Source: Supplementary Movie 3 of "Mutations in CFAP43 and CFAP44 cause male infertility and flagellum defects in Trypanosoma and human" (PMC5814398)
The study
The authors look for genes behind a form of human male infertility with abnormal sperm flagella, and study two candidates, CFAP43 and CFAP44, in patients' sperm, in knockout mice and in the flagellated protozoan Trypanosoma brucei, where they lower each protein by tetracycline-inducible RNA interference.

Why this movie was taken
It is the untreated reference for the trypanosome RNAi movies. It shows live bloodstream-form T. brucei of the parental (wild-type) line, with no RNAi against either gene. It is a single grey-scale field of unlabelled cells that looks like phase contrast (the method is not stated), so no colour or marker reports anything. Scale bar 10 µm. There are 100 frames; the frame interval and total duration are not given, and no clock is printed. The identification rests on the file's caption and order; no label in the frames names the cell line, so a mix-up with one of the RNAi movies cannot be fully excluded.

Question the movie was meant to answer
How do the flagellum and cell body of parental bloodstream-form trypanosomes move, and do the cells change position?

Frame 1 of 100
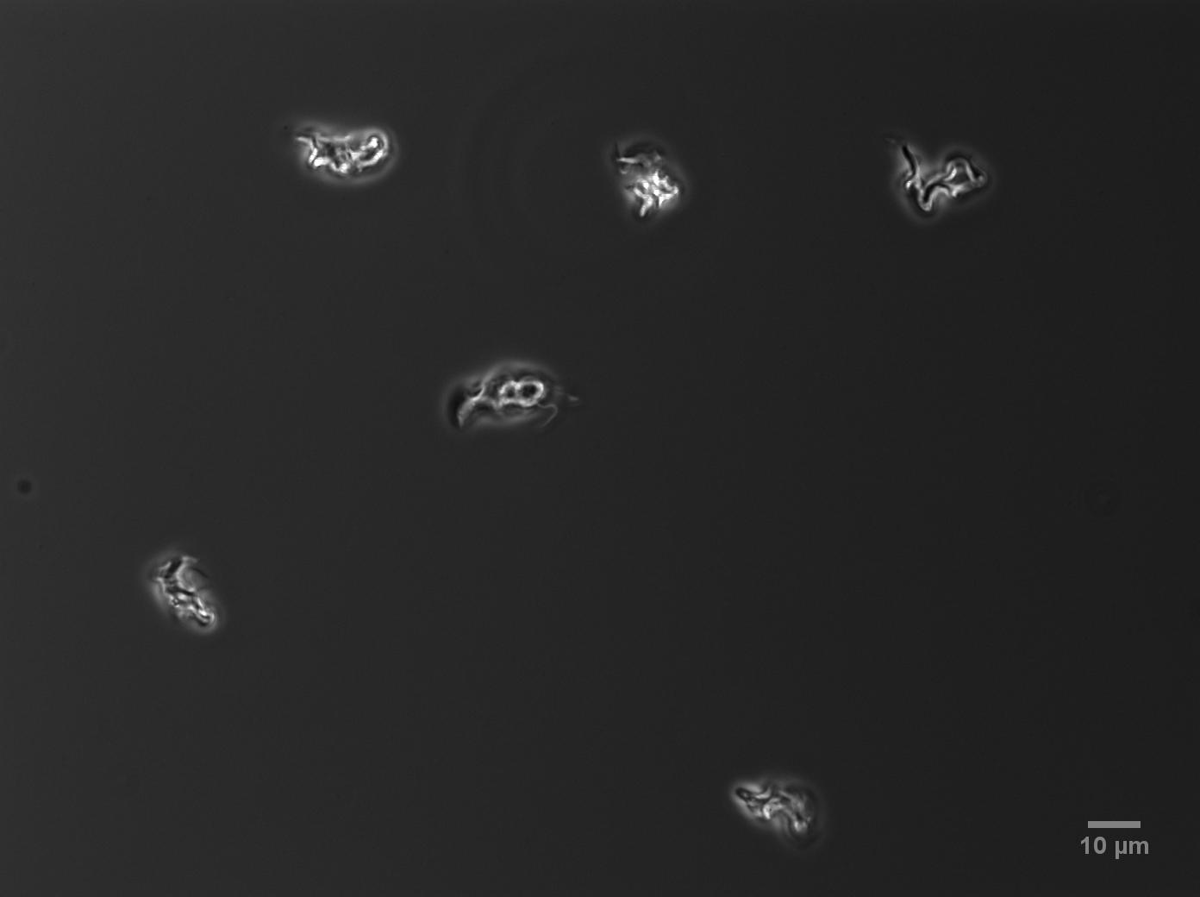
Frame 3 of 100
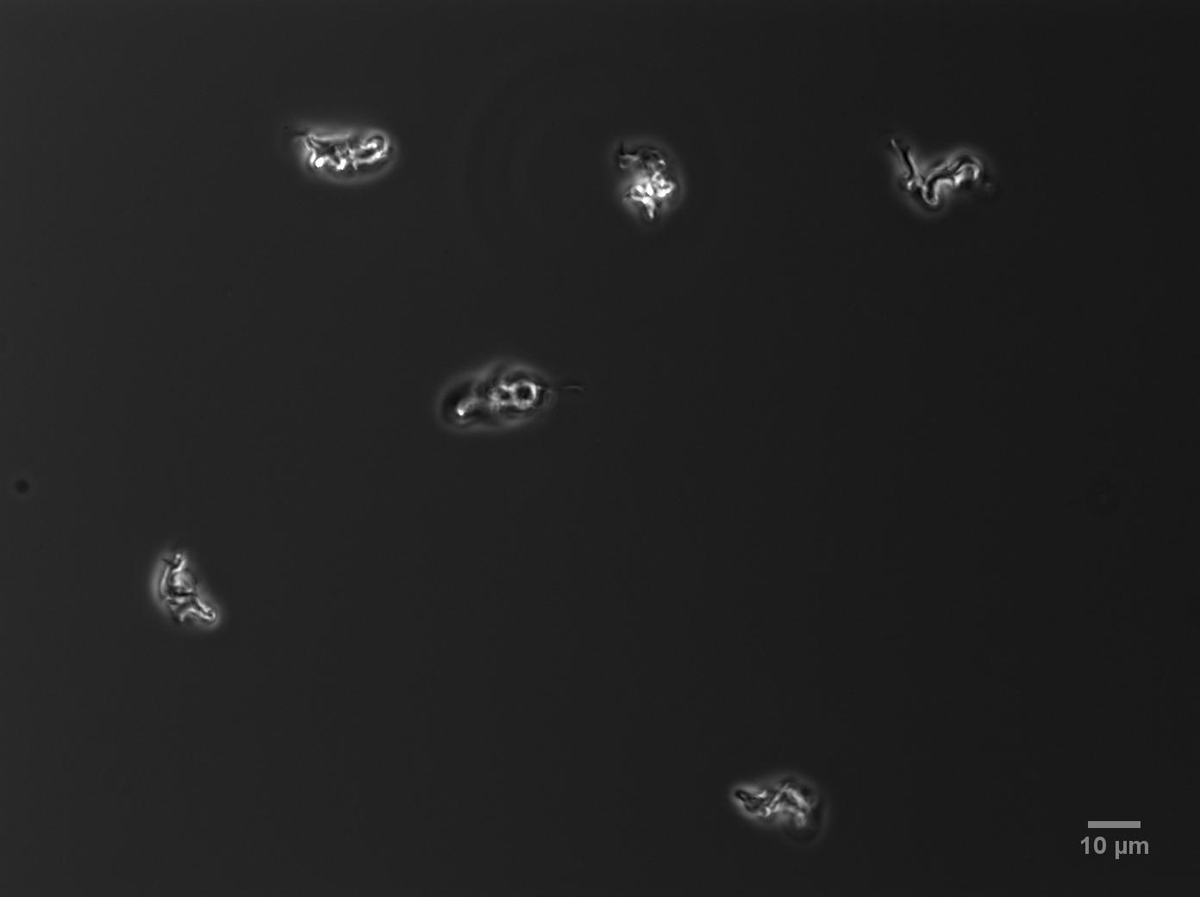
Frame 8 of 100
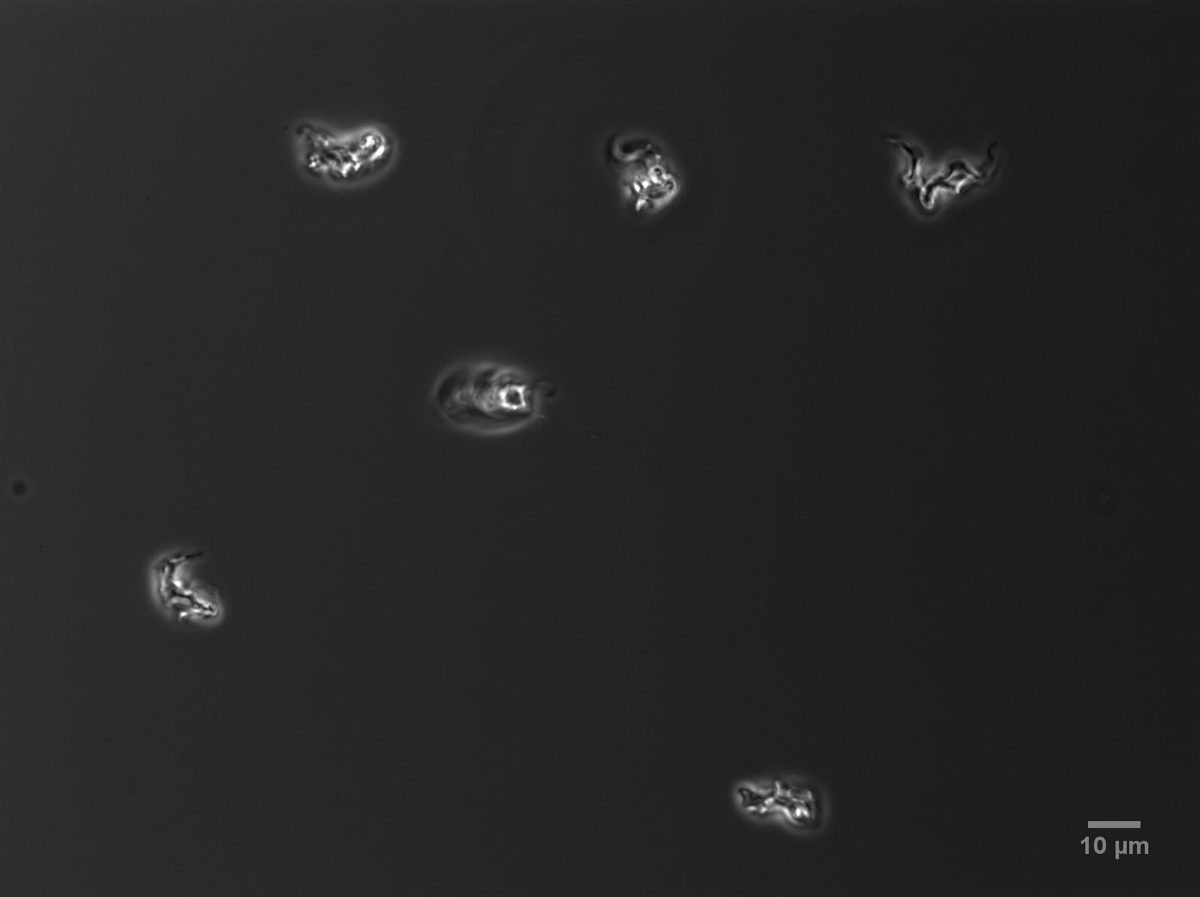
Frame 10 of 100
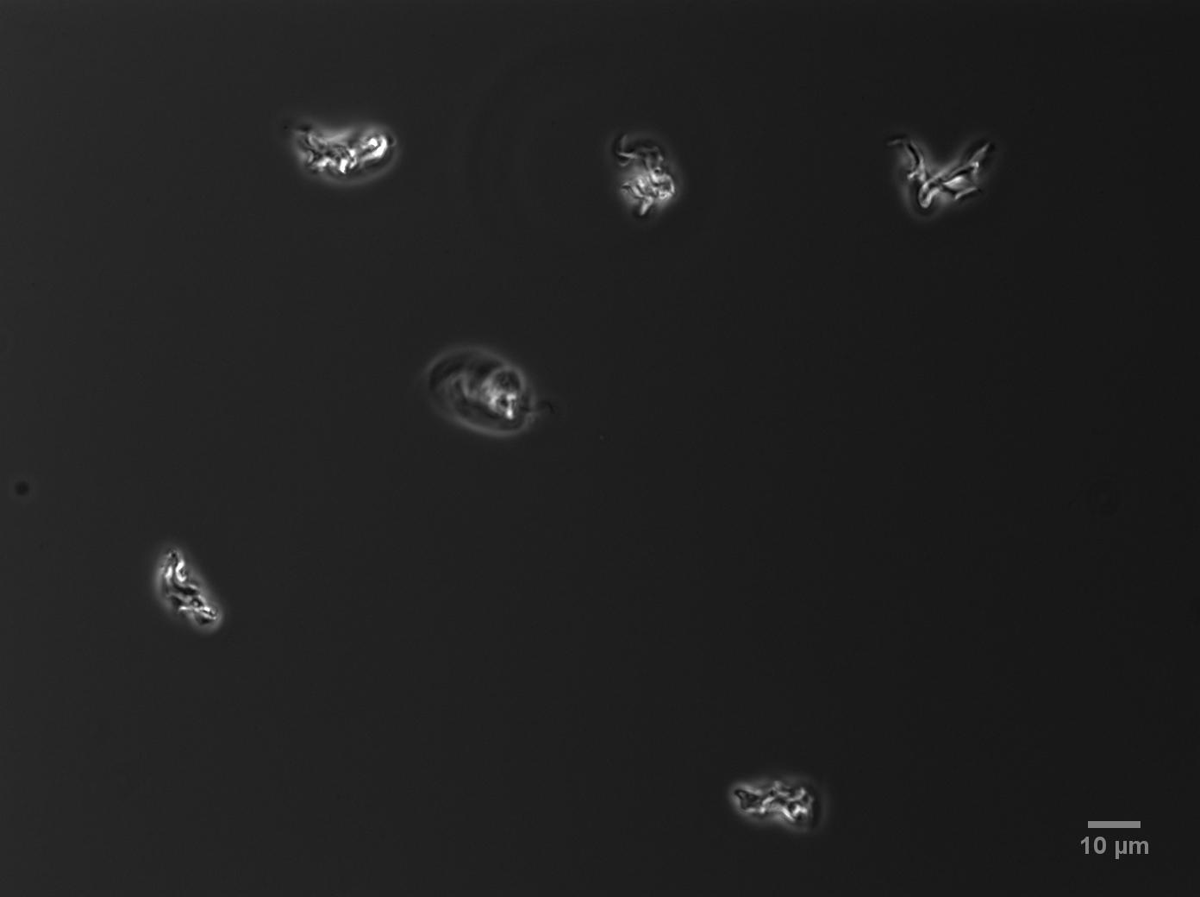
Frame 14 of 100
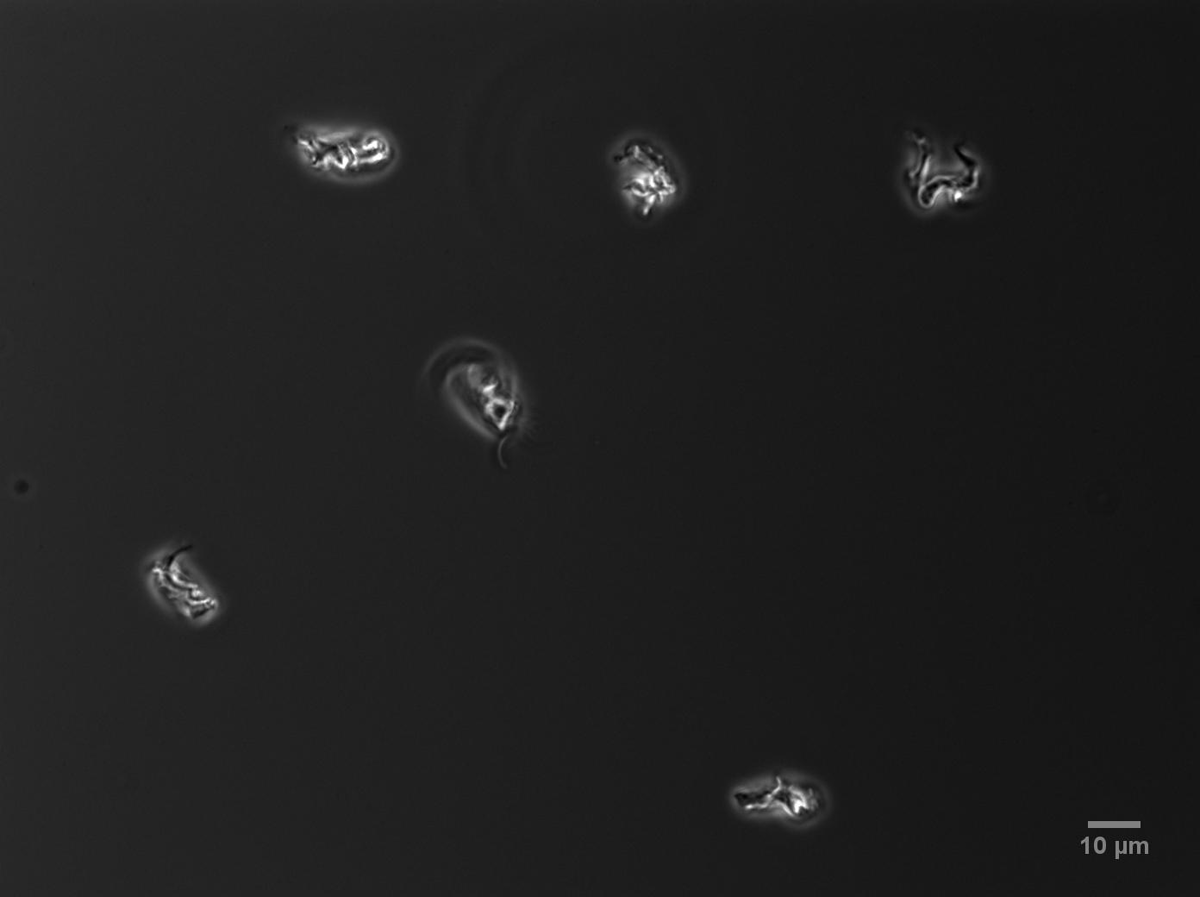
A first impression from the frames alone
The central cell's wobble looks like a one-handed, roughly periodic precession of about 30 frames. Seen: the cell passes near end-on about three times (around frames 26-29, 53-63 and 88-94) and lies near level between them (about 1-6, 39-46, 71-77, and nearly level at 100). In each earlier level phase the ringed end sweeps the same way on screen, clockwise: from rightward to down (1-22), from right/lower-right to down (34-49), and from upper-right to right/lower-right (66-80). It then foreshortens and emerges on another side. Whole poses nearly repeat: frame 14 resembles 43 (hooked thread, ringed end lower right) and frame 22-23 resembles 49 (narrow end up, blurred rounded end below). The notes call this wobble but do not report the recurrence or constant handedness. Inference: the body axis may move round a cone whose axis is tilted to the focal plane and slowly shifts. A steady chiral torque from the flagella would do this, and it would be rotation with almost no thrust. Irregular tumbling is less likely but possible, since only about three cycles are seen.

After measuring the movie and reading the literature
Wobbling trypanosome probably belongs to a knockdown movie
One of six parasites tips nearly end-on three times while mostly turning clockwise on screen, but the motion is not shown to be a regular one-handed cone, and the movie is probably an RNAi-knockdown clip rather than the wild-type reference.

The test that would settle this claim, three-dimensional tracking of many cells at a known frame rate, cannot be run on one focal plane, and the tests that could be run did not support a steady cone. What is visible is real but belongs to one cell of six.

That cell foreshortens to nearly end-on around frames 29, 63 and 88 and lies level near the start, near 41, near 76 and at the end. When level, it turns clockwise on screen in 44 of 48 frames; a stricter shape-only measure gives 26 clockwise to 3 counter-clockwise.

Against a regular one-handed precession, the narrow end swings back about 75 degrees between frames 26 and 33, although foreshortening may exaggerate this. End-on passages are 34 and 25 frames apart, and a random process with the same memory matches the recurrence one time in ten. A turn takes about 61 frames while tilt recurs in about 30. The two named pose pairs rank only near the 88th percentile. None of the five neighbours shows the same three deep minima, and they turn either way or hardly at all. In MOESM5 none of five objects shows the cycle; in MOESM4 handedness could not be measured because shape changes too fast between frames.

The more useful result concerns identity. Both files described as RNAi trypanosomes are sperm, and both described as sperm are trypanosomes. Of the three trypanosome clips, only MOESM4 has mostly slender, fast-changing cells. After median drift is removed, the six main-movie cells move 9-38 pixels and five MOESM5 objects 0-21, against 50-108 in six of seven MOESM4 tracks. I infer that the main movie is one of the knockdowns. Several things weaken this: nothing is labelled, flagella were not counted, frame intervals are unknown, much of the raw MOESM4 movement is shared drift, and object areas overlap and include halo.

If so, the wobble is ordinary in kind. The paper reports abnormal beating, failed cytokinesis, extra flagella and enlarged flagellar pockets after either knockdown. Tumbling without travel in motility knockdowns is published, most closely by holography after dynein-chain RNAi, and body asymmetry is known to drive rotation in swimming cells. Only the clockwise-biased, repeatedly end-on turning of one cell is left as new. Its mechanism is untested, and the ringed end is only possibly an enlarged pocket. A correctly labelled parental control, frame intervals and three-dimensional imaging of many cells are needed.

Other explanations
1. Steady one-handed precession about one tilted cone from a constant chiral torque (about 10%). For: 44/48 level frames clockwise. Against: 75-deg swing-back, unequal intervals, p = 0.10, turn about 61 frames versus tilt about 30. A drifting cone or added nutation is not excluded.
2. Passive turning by flow, drift or Brownian motion (about 7%). For: cells share a drift (median -16, -31 px). Against: the five neighbours net +12, -69, +77, +27 and +195 deg, so no field-wide rotation; threads and body move actively. Local shear on this cell alone is untested and there is no dead cell.
3. One end tethered and pivoting (about 3%). For: little displacement. No fixed point is apparent in the montages; pivot position was not measured.
4. Ordinary tumbling of a wild-type or late-dividing cell (about 15% as to cell identity, overlapping the others). For: wild-type and dividing cells tumble, and areas overlap with MOESM4. Against: 6 of 6 cells stay put and change slowly, with frame interval unknown.
5. Repeated frames: excluded.

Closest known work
Nearest: PMC3358310 (opened by keyword): in bloodstream T. brucei, dynein intermediate-chain RNAi makes cells tumble exclusively. Same: motility knockdown, reorientation with little travel. Differs: trajectories, not the body axis of a single large cell. Left as new: only the mostly clockwise, repeatedly end-on turning of 1 cell.
PMC3499580 (opened by keyword): asymmetric body gives same-handed long-axis rotation during swimming; beat reversals cause tumbling; dividing cells tumble.
PMC5308837 (opened by keyword): chiral shape gives longitudinal rotation in procyclic cells.
PMC1579245 (opened by keyword): trypanin knockdown gives 'monstrous' multiflagellated bloodstream cells; no rotation handedness in the passages returned.
PMC3280300 (opened by keyword): TbSAXO knockdown procyclic cells stay in place with an uncoordinated beat.
PMC9536576 (opened by keyword): LC2 knockdown cells tumble with vigorous beat.
PMC12053360 (search abstract only): Chlamydomonas uni1 cells rotate mostly one way.

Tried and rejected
Single-cone fits with fixed and flipped tilt sign; autocorrelation against AR(1), p = 0.10. Pose-matching: named pairs unexceptional. Shared rotation: rejected. Dust-speck drift tracking lost its target; median-cell drift was used instead and reduced the MOESM4 displacement contrast. Handedness in MOESM4: rejected as unmeasurable from PCA angle, because of large steps. MOESM7/8 as RNAi controls: they are sperm.

